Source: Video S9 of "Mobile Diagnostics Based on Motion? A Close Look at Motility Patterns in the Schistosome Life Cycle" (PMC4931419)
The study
The authors ask whether the way parasites move, measured by computer vision in videos from simple microscopes and phones, could help identify them. They analyse old recordings of schistosome stages and new phone recordings of two harmless model organisms.

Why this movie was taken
The free-living nematode Turbatrix aceti (vinegar eel) stands in for invasive nematodes. It was filmed at the water/air interface with an iPhone 4S and add-on macro lens in a bottle cap, under external UV/blue LED light; no fluorescent marker is described. Left: the video with analysis overlay. The red box encloses the detected worm and red marks its detected ends; magenta is apparently the displacement of the mid-body from the line joining the ends, and green apparently the midpoint of that line. Upper right: displacement (pixels) against, apparently, frame number. Lower right: Fourier magnitude against frequency (Hz) for a printed 11-frame window. Printed times imply about 29 frames/s (caption: 25); playback is slowed by repeated frames. No scale bar.

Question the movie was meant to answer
How does the worm's body displacement vary over time, and which frequencies does it contain?

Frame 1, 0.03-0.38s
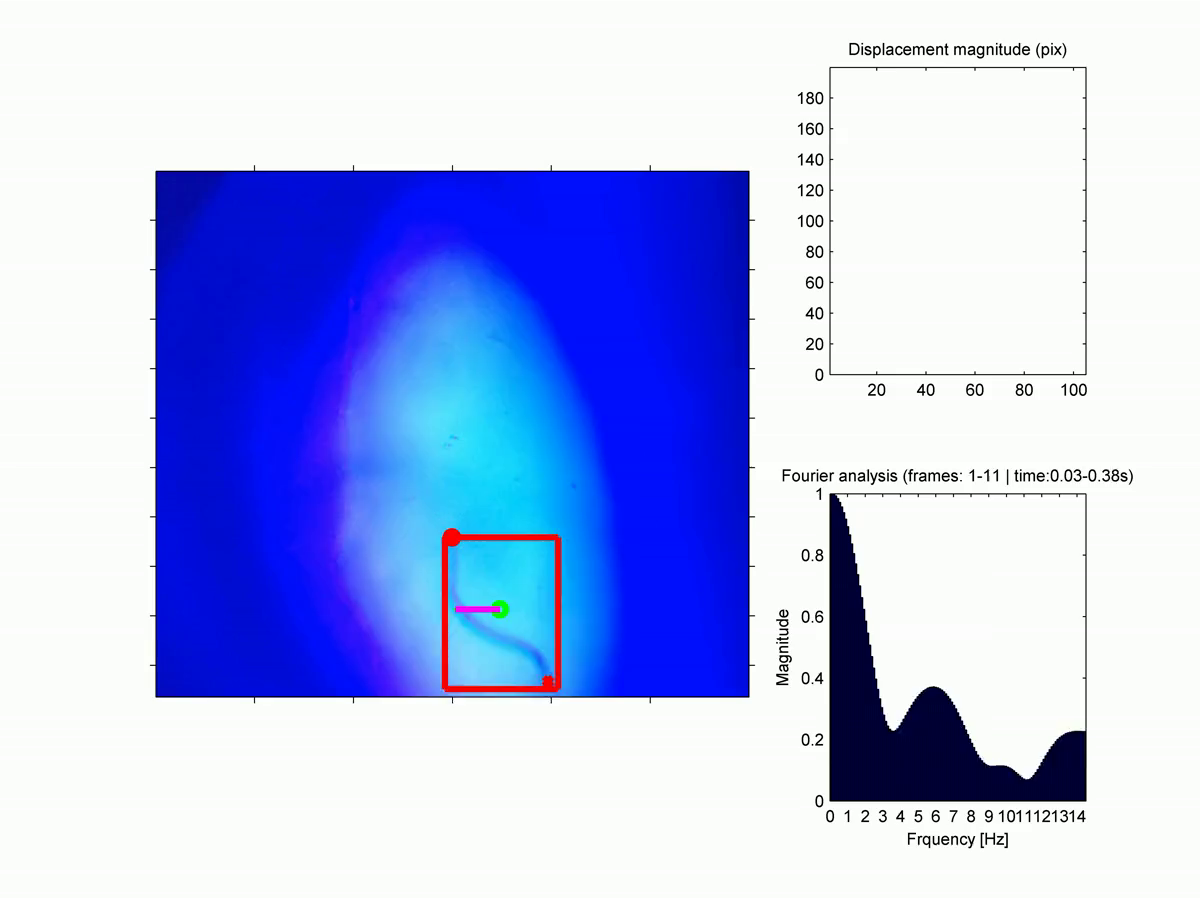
The animal is a single vinegar eel, swimming by bending a slender, pressurised body. In nematodes generally, longitudinal muscles lie along the dorsal and ventral body wall and there are no circular muscles, so fluid pressure and the elastic cuticle oppose their shortening. Work in *C. elegans* and *Ascaris* shows excitatory motor neurons contracting one side while inhibitory ones relax the other; a similar circuit probably drives *Turbatrix*. Bends passed along the body push against the fluid and generate thrust.

The experiment reduces this wave to how far the mid-body departs from the line joining the two ends, and asks how often it does so.

Here the worm holds a shallow S, with opposite curvatures in its two halves, as expected if different muscle sides are shortened along its length. Its mid-body is bowed well off the end-to-end line. Head and tail cannot be told apart, and one frame cannot show which way a wave travels.

The displacement trace is still empty. The first spectrum peaks at zero, probably reflecting average displacement, with a secondary hump near 6 Hz. About 0.35 s of data resolves only roughly 3 Hz, so this hints at rapid beating; if displacement is unsigned, left and right bends could also double the apparent frequency.

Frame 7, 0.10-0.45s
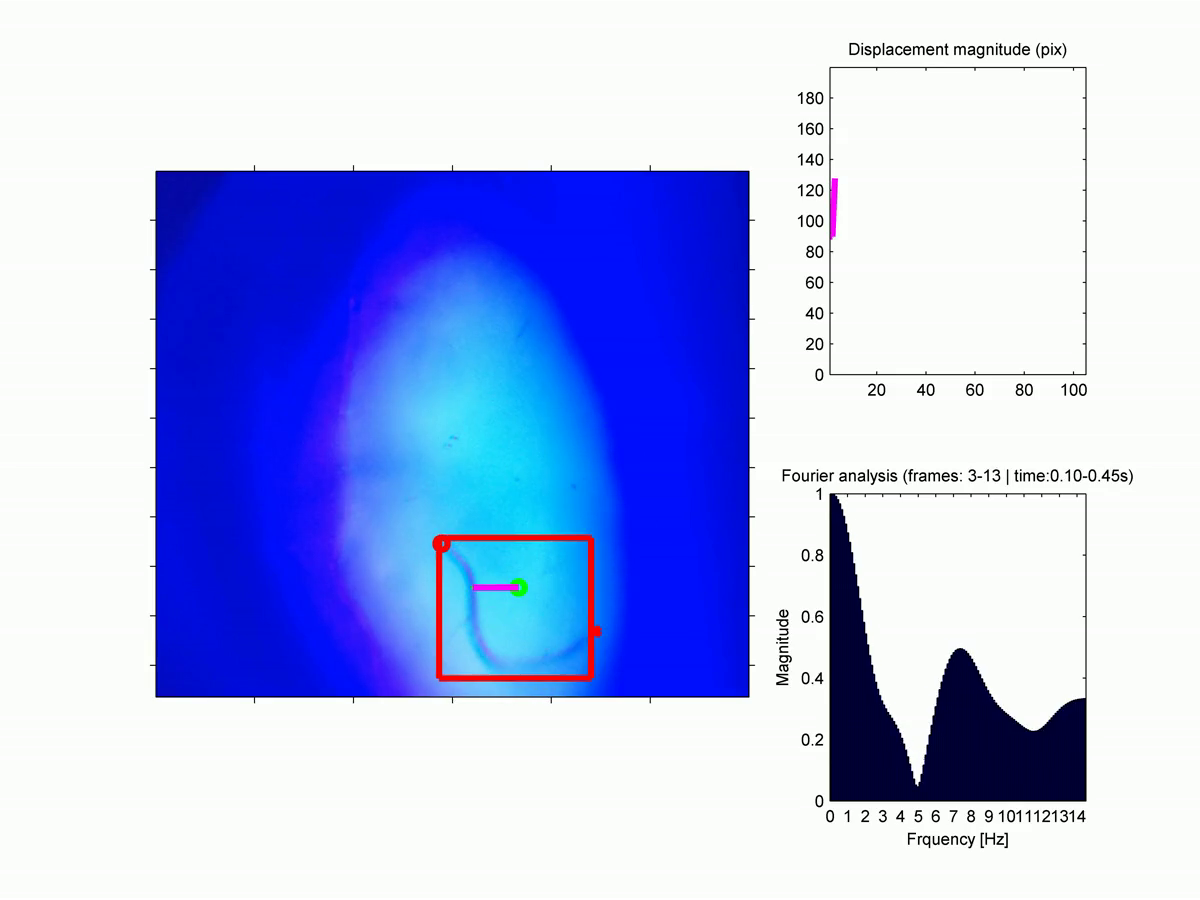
The worm is reshaping its bends at swimming speed. Over about 0.07 s the main bend shifts from the upper half toward the lower end, whose tip swings from pointing down to pointing up, while an opposite bend forms near the upper end. This succession suggests a wave travelling from upper to lower end, as if muscle contraction on each side were passed along the body. In other nematodes forward swimming sends waves from head to tail, so the upper end may be the head, but three frames cannot settle this.

The displacement trace climbs from roughly 90 to 127 pixels, but one correction: the marked offset runs sideways to the body and now meets it well nearer the upper end than mid-length, so it mixes bend depth with wave position.

The secondary spectral peak moves from 6 to about 7.4 Hz. That lies within the coarse resolution, so it supports rapid rhythmic bending but not a genuine speeding up.

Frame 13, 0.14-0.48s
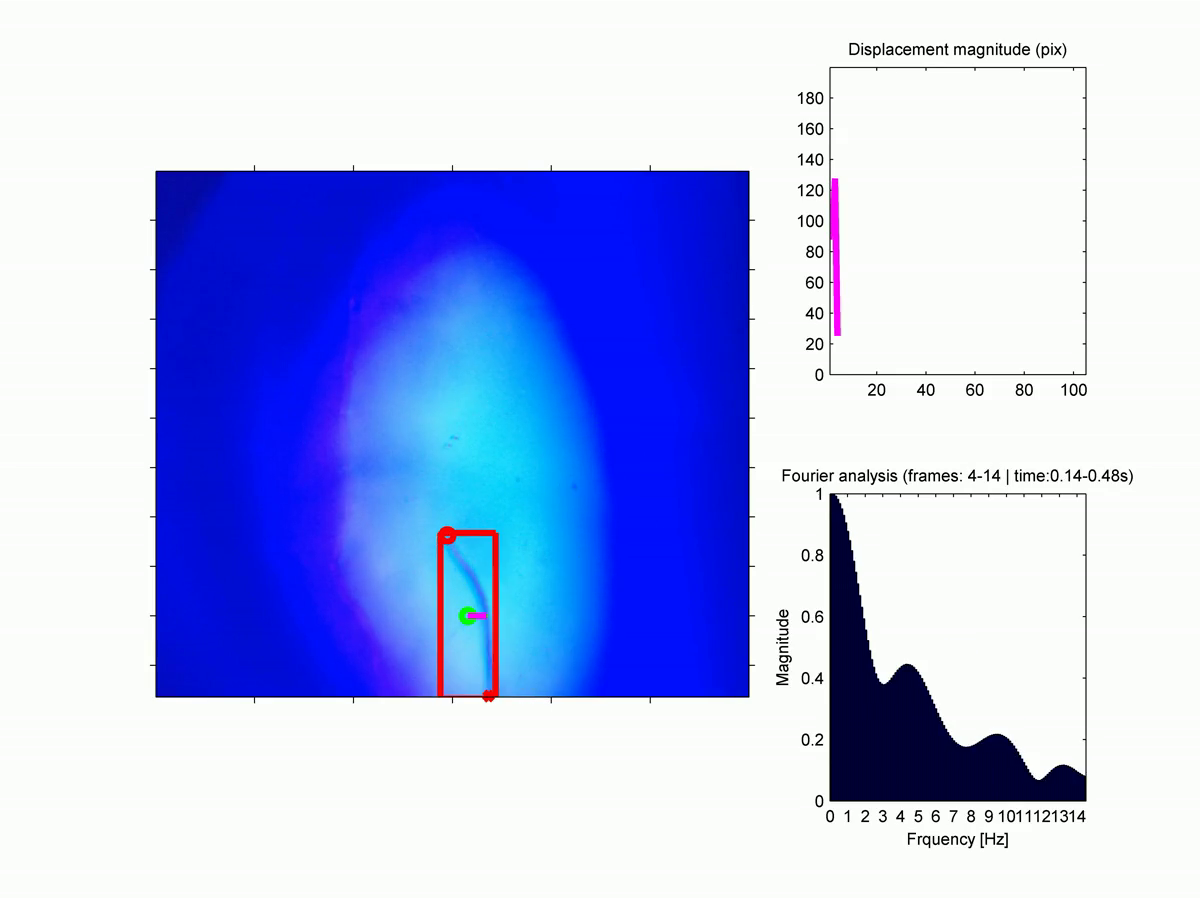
The worm has swept its lower body across to the other side within about 0.035 s. The deep bend that turned the lower end sideways is gone, and the body now runs nearly straight down from a gentle bend of opposite sense. That bend was just forming near the upper end and now lies farther along, which strengthens the case for a wave passing from upper to lower end. Probably the muscle that was shortened has relaxed as its antagonist contracted, with the elastic cuticle helping to straighten the body.

The displacement falls from about 127 to 25 pixels, but the body now lies on the other side of the end-to-end midpoint. If the trace is unsigned it hides this reversal, and counting its peaks could overcount full beats; the fall, however, is steeper than the shrinking of the marked offset, so the reading may also depend on which side the body bows. The fall is also partly unreliable: the visible body is about a third shorter and stops at the image border, so the lower end has probably left view.

The secondary peak drops to about 4.4 Hz after a one-frame shift, so no beat frequency is established yet.

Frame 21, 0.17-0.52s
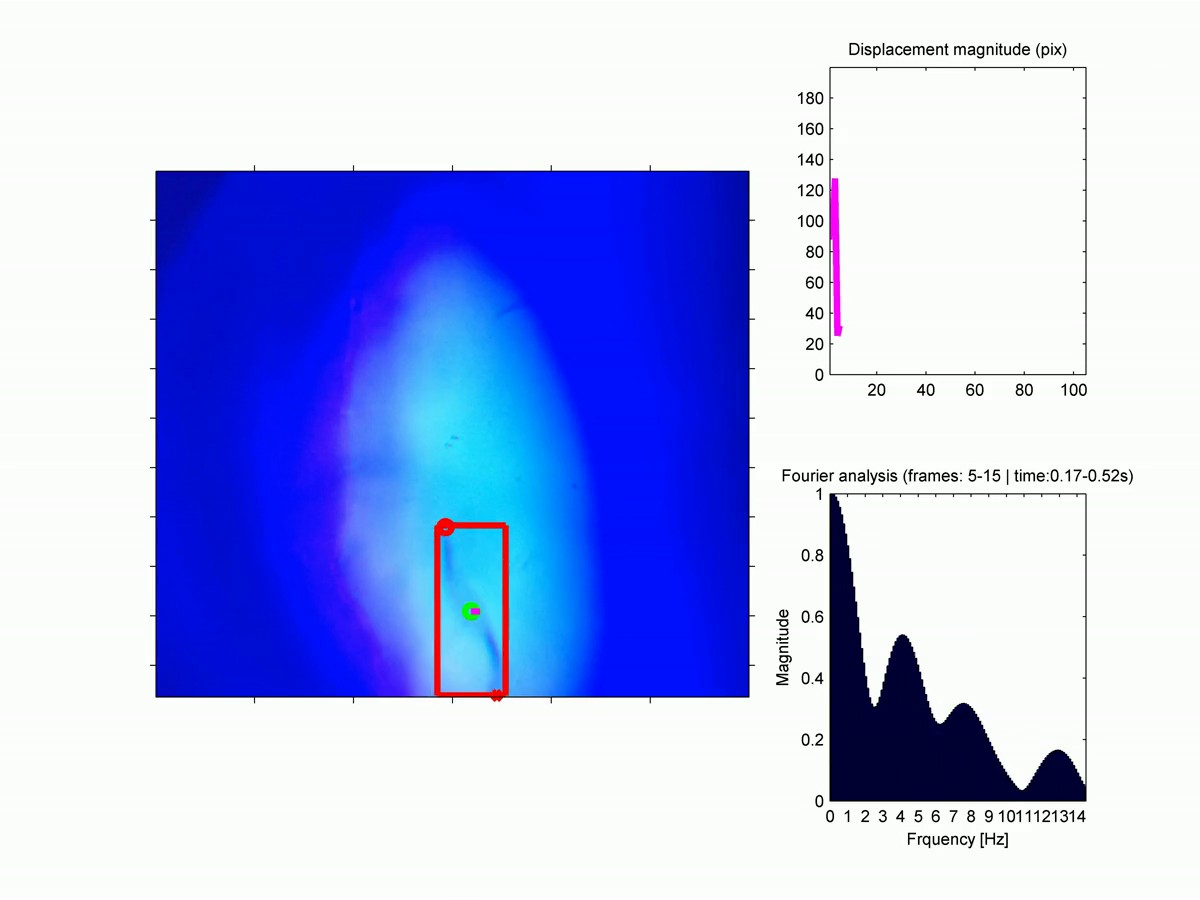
The worm is starting the next bend near its upper end while the earlier one travels on, which is the clearest sign so far of a wave running from upper to lower end. Within about 0.035 s the single gentle bend has slid down to the lower part of the visible body, and an opposite bend has formed behind it, making a shallow S. Probably each side's muscle contracts in turn at the upper end, and the activity then passes along the body. The upper tip also edges upward, opposite to the wave, as forward thrust would predict if it is the head, but a single small step could be a sideways swing.

The marked offset shrinks as the body crosses the end-to-end midpoint, yet the trace ticks up slightly, from about 25 to 30 pixels, so the two disagree. The lower end still seems to be out of view.

The secondary peak strengthens near 4 Hz, with another near 7.6 Hz that could be its harmonic. This is unchanged within resolution.

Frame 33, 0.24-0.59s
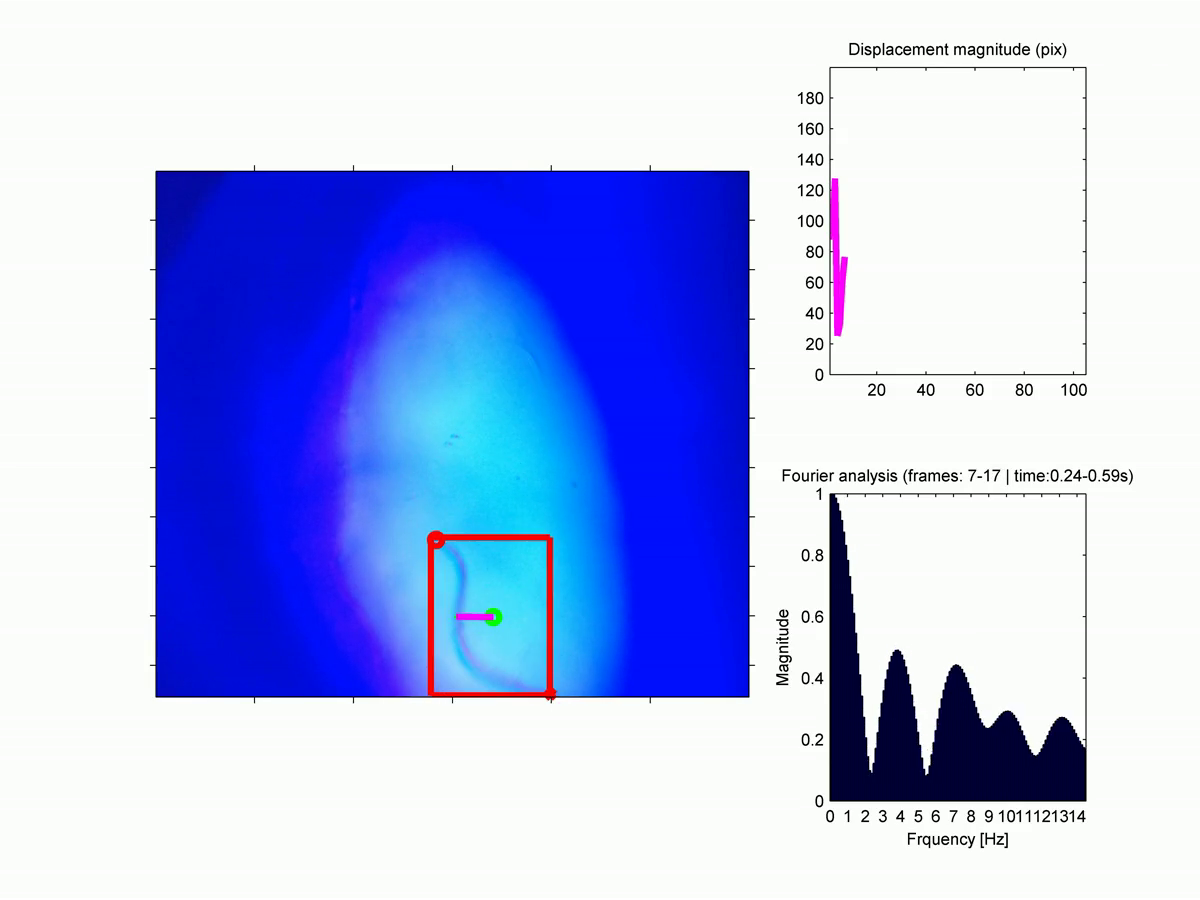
The worm is passing the next bend down its body while starting another behind it, so the alternation is continuing. The bend that had just formed near the upper end deepens and slides into the lower half, turning the lower body sharply sideways, and an opposite bend appears near the upper end. Probably each muscle side is recruited at the upper end and then in sequence along the body.

The body is now back on the original side of the end-to-end midpoint, its offset rising from about 30 to 60 to 76 pixels. The shape resembles that seen roughly 0.14-0.17 s earlier, suggesting a full beat at about 6-7 Hz. The near-7 Hz peak, now almost as strong as the one near 4 Hz, may therefore be the beat itself rather than the harmonic I suggested, though the border still clips the lower end.

The upper tip has moved back downward and sideways, so its earlier rise was probably a swing, not evidence of forward progress.

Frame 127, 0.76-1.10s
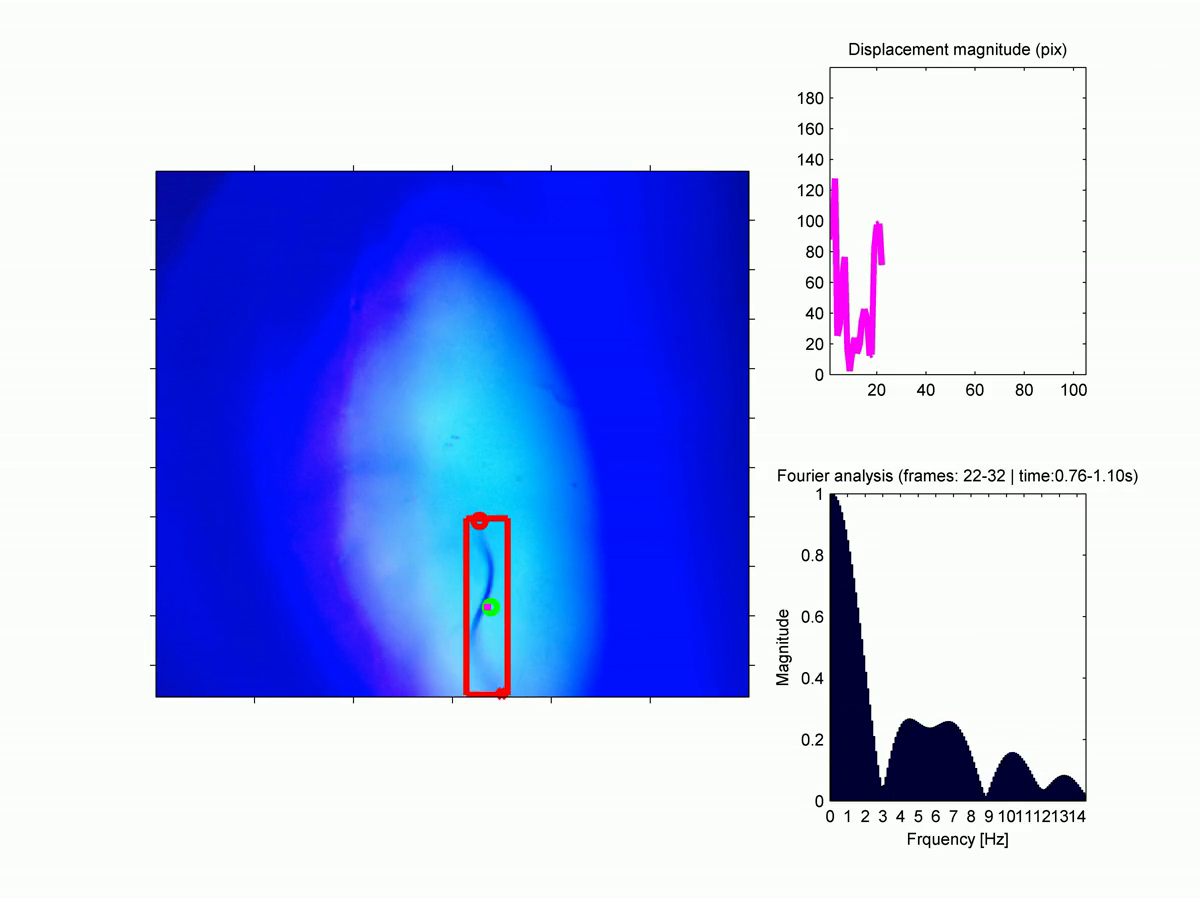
The worm briefly holds its bend, then resumes the same travelling wave, so its rhythm is not yet perfectly even. From about 0.28 to 0.38 s the visible body keeps nearly the same gentle bow near the upper end, shifting sideways only about a quarter as far per frame as in the beat before. That beat takes about 0.28 s, against about 0.18 s for the next. The drive from the alternating muscle sides probably lapsed for a moment, although the clipped rear could still have been moving. Afterwards a bend slides from the upper half toward the lower end, an opposite bend follows, and the first curvature reappears in about 0.17 s.

During the hold the displacement trace falls to about 5 pixels and makes only a small ripple to about 22, which is not a beat. In the latest cycle it is low (about 12 pixels) when the body bows to one side and high (about 98) on the other, so it may be signed about a shifted baseline; that weakens my overcounting warning.

The spectrum's broad double hump at 4.5-7 Hz resolves no change of gait. The upper end has shifted mostly sideways and slightly upward, so beating has produced little net progress; with the lower end still clipped, thrust and full bend amplitude remain unmeasured. Elsewhere a much smaller thread-like object bends and fades in and out near the edge of the lit area, probably an untracked juvenile.

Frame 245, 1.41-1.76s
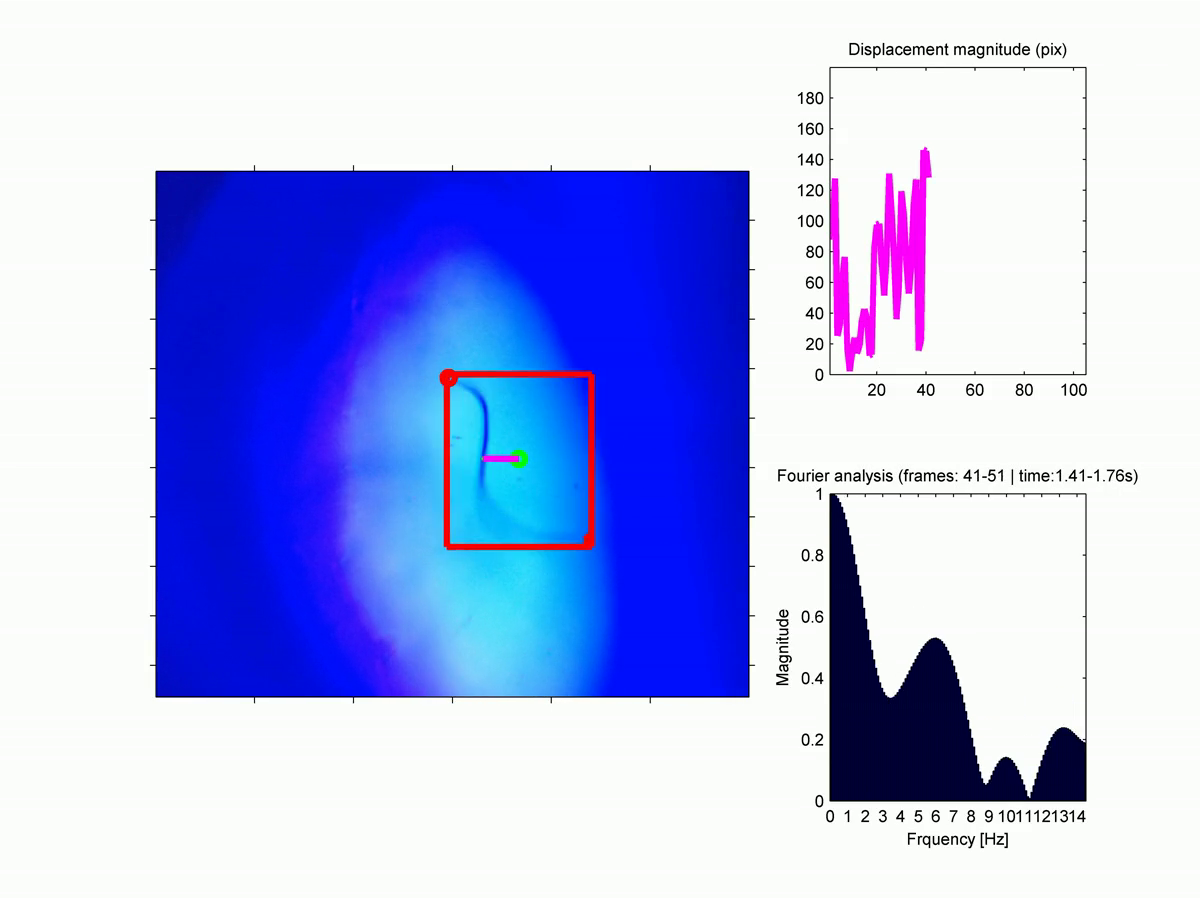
The worm is swimming forward, driven by bends that still run from its upper to its lower end. In 0.65 s its upper end has advanced by roughly half a body length, bringing the whole animal into view. Since the body moves opposite to the wave, the upper end is very probably the head; my earlier reading of its rise as mere swing holds for a single beat, not for this net travel.

In the latest cycle the mid-body bows to one side, crosses over for about two frames, then returns as a new bend forms behind the leading end. This takes about 0.17 s, and recent trace peaks lie about five frames apart, so the beat is near 6 Hz.

Trace swings have widened, reaching about 16 to 147 pixels, and the secondary spectral peak has doubled to about 0.53 at 6 Hz. Stronger muscle bending is possible, but measuring the unclipped body probably explains much of this. High values still match one side, supporting a side-dependent baseline.

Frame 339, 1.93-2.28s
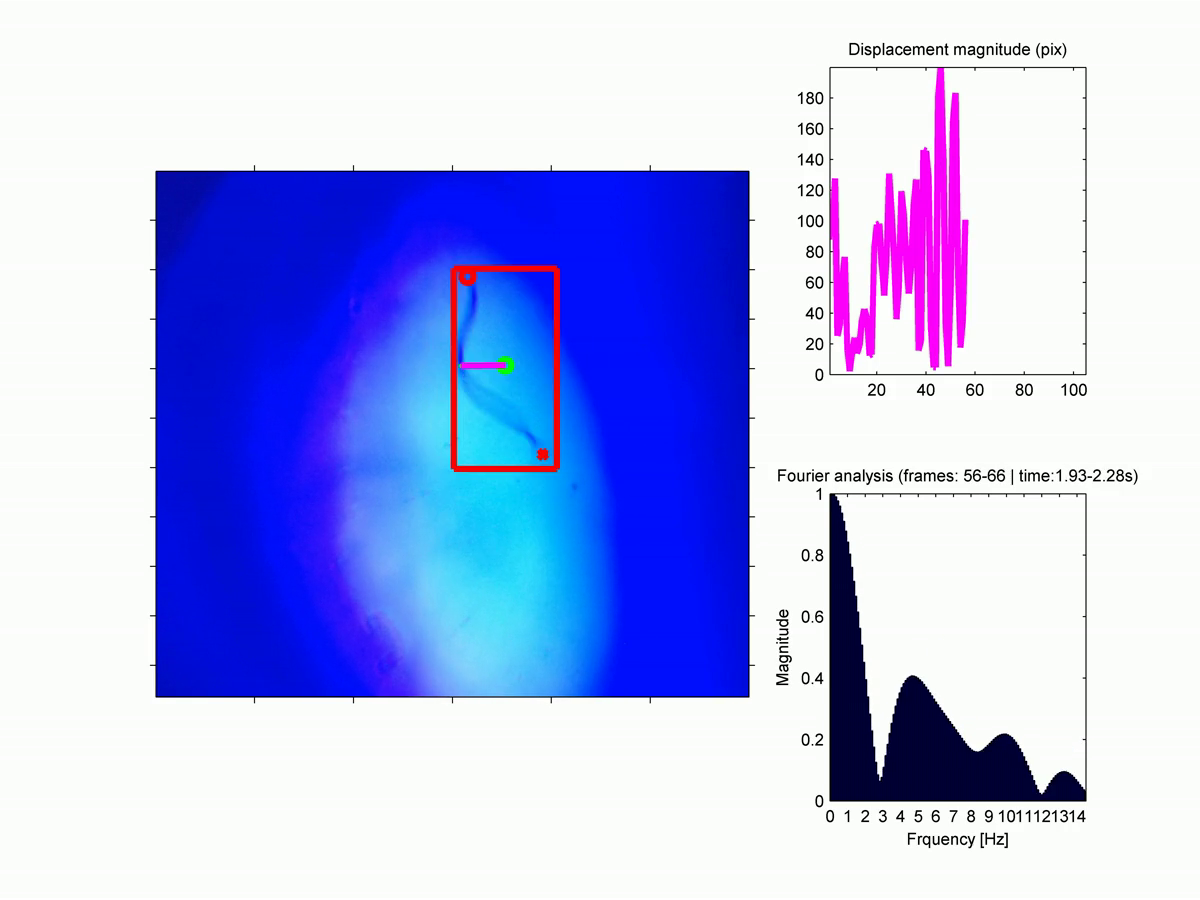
The worm continues to swim forward: in 0.52 s, about three beats, its leading end has advanced by about two-fifths of a body length. In the latest cycle a mid-body bow gives way to an opposite bend behind that end, which slides tailward before the first curvature reforms, all in about 0.17 s. This fits repeated alternation of the two muscle sides from head to tail. Nearly a full wave fits along the body, yet the worm gains only about a seventh of a body length per beat, so the wave slips through the fluid much more than it pushes the animal forward, as is usual for thin undulating swimmers.

Trace peaks reach about 180-200 pixels. Since the whole body is now in view, deeper bending is more plausible, though about five samples per beat can miss extremes. The deepest bows come in beats of about 0.2 s, slightly longer than the latest one, so a larger swing may take more time. Opposite bows still give high and low values, supporting one peak per beat. Peaks five to six frames apart give 5-6 Hz; the spectral peak at 4.7 Hz shows no resolved slowing, having moved between about 4.5 and 7 Hz in neighbouring windows.

